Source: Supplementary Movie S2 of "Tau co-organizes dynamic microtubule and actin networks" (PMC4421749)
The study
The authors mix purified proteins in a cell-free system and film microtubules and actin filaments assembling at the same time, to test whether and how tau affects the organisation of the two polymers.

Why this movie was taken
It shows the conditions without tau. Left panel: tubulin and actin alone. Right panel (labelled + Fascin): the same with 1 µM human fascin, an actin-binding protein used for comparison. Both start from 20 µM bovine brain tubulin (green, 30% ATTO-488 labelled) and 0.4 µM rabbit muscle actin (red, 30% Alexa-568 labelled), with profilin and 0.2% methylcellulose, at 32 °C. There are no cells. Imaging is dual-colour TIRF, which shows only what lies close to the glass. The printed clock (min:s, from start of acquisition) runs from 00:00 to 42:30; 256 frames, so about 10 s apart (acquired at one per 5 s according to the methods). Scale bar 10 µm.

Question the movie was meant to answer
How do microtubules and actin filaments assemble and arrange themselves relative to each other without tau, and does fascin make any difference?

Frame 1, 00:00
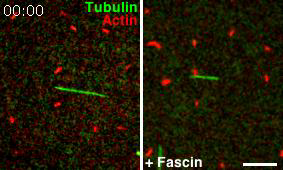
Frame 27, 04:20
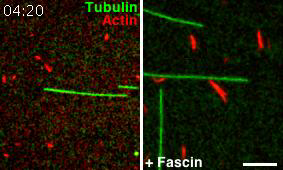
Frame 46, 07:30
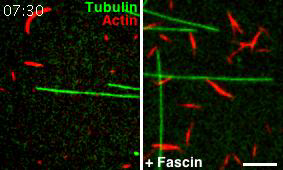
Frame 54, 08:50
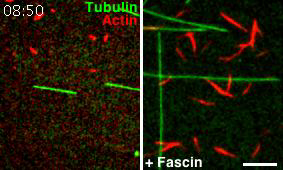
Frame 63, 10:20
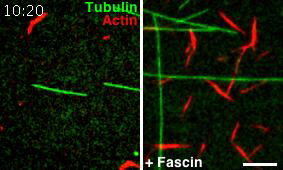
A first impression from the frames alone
Microtubules grow two to three times faster with the actin bundler, at both ends, and no followed end collapses. Seen: faster ends gain about 3.5–5.5 µm/min with fascin against 1–2 without, slower ends are also faster, and several long catastrophes occur only without fascin. Established: fascin has been reported to bind microtubules (PMC4696496). Inference: fascin might act on microtubules, or active tubulin or temperature may differ. A uniform gain at both ends fits a higher effective tubulin concentration as well as it fits a lattice or tip effect. Crowding also makes collapses harder to see late in the fascin field.

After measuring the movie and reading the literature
Faster microtubules with fascin: scale and chamber doubtful
On screen, microtubules in the one fascin chamber lengthen about 2.5-3 times faster than in the one control chamber, but the control's size scale conflicts about twofold with the paper's own figure and a second fascin field shown there is slow, so fascin cannot be given the credit.

The tests that would settle the cause, replicate chambers and fascin controls at a known temperature and scale, cannot be run on these files. What follows concerns one chamber with the actin bundler fascin and one without.

Seen: on the movie's own bar, five faster control fits give 1.3-1.6 µm/min and six slow ones 0.5-0.7. With fascin, four well-tracked fast ends give 3.4-3.9, three short tracks read higher, and six slower fits give 1.5-2.5. The medians differ 2.5-fold and 3.4-fold. The distributions touch: one slower fascin end equals a fast control end. Drift is small. About five control collapses and no clear fascin collapse were found; two abrupt fascin dropouts look like sideways swings. Since fascin ends are watched for less time, about two would be expected, and seeing none has a chance of about 16% on my rough exposure estimate.

The comparison is unsafe. The bar is drawn only in the fascin panel. The control recording reappears in Fig. 2a, recognisable by the same microtubules and actin rods, and there the printed bar implies a scale 2.1 times different; the clocks agree. Either bar could be wrong. Control microtubules look unusually thin by the movie's bar (0.69 µm against 0.80-1.07 in the other panels), which suggests a correction of roughly 1.2-1.5 rather than 2.1. The fascin field could not be matched to a figure, so its scale and clock remain unchecked.

A second fascin field, in Fig. 2a, argues against a fascin effect. Two of two ends followed over the first interval advance about 1.5-1.6 µm/min, and later intervals are slower. Those are sparse hand measurements using a bar drawn in another panel. Movie S6, without fascin, has two ends at about 3.3-3.7 in 21.5 µM tubulin, though with a tau fragment present and a single bar for four panels. The same method on S3 gives about 1.4-1.7, near the published 1.28.

Against my reading: even with the largest correction the slow ends remain about 1.6 times faster with fascin, and with the width-based correction fast ends remain about 1.8 times faster. A real difference between these two chambers is therefore likely. That it comes from active tubulin or temperature is inference, supported only by the general rule that both ends grow faster with more tubulin.

The nearest paper opened reports fascin binding to microtubules and slower growth with fewer catastrophes after fascin loss: it agrees on growth and disagrees on collapses. The source paper gives no fascin growth rate in what I read. Nothing new about fascin is established; the useful result is the scale conflict.

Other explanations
Mutually exclusive with the best explanation:
R1 Calibration alone (space, or an unverified frame interval in the fascin panel), no true difference: about 10%. For: 2.1-fold conflict; scaling would affect both ends. Against: slow-end gap of about 1.6 left after correction; widths support only about 1.4. The fascin panel's clock could not be checked because I did not recognise that field in any figure.
R2 Fascin speeds growth at both ends: about 5%. For: on-screen rates; reported fascin-microtubule binding and slower growth after fascin loss in cells (PMC4696496). Against: slow Fig. 2a fascin field; comparable S6 speed without fascin; one chamber.
R3 Fascin suppresses collapse: about 2%. For: 0 clear events against about 5. Against: P(0) about 0.16 by chance; in Fig. 2a with fascin some microtubules seen at 37:30 or 42:45 are absent later (cause not seen); fascin LOSS lowers catastrophe in cells, the opposite sign.
R4 Something else, such as actin bundles holding fast-growing ends in the imaged layer: about 3%, untested.

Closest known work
Nearest, opened in passages: PMC4696496. Fascin binds microtubules (about 25% co-sediments with taxol microtubules); fascin-depleted HeLa cells show slower growth, delayed regrowth and fewer catastrophes. Same: fascin associated with faster growth. Differs: knockdown in cells, no purified dynamic growth assay in the passages read, opposite catastrophe sign. What would be left as new is a direct effect of purified fascin on growth rate, which these data do not establish.
PMC10945504 (opened in passages): growth at both ends rises linearly with tubulin (GMPCPP), which fits the ordinary explanation.
PMC7698196 and PMC12402178: search abstracts only. PMC4421749 is the source paper.

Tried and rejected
Drift as the source: rejected. Wrong control clock: rejected to about 3%. Fascin collapses: kymograph dropouts first looked like catastrophes; close-ups favour swings, so not counted. Noise autocorrelation for native pixel size: inconclusive. Matching the movie's fascin field to Fig. 2a or 3c: none recognised by eye, so its scale and clock are unchecked. S6 1R and several other kymographs were unreadable or showed sudden landings and were not used; one S6 0R track looked steeper, about 7 µm/min, and is not relied on. All figure measurements are by eye, not pixel data.

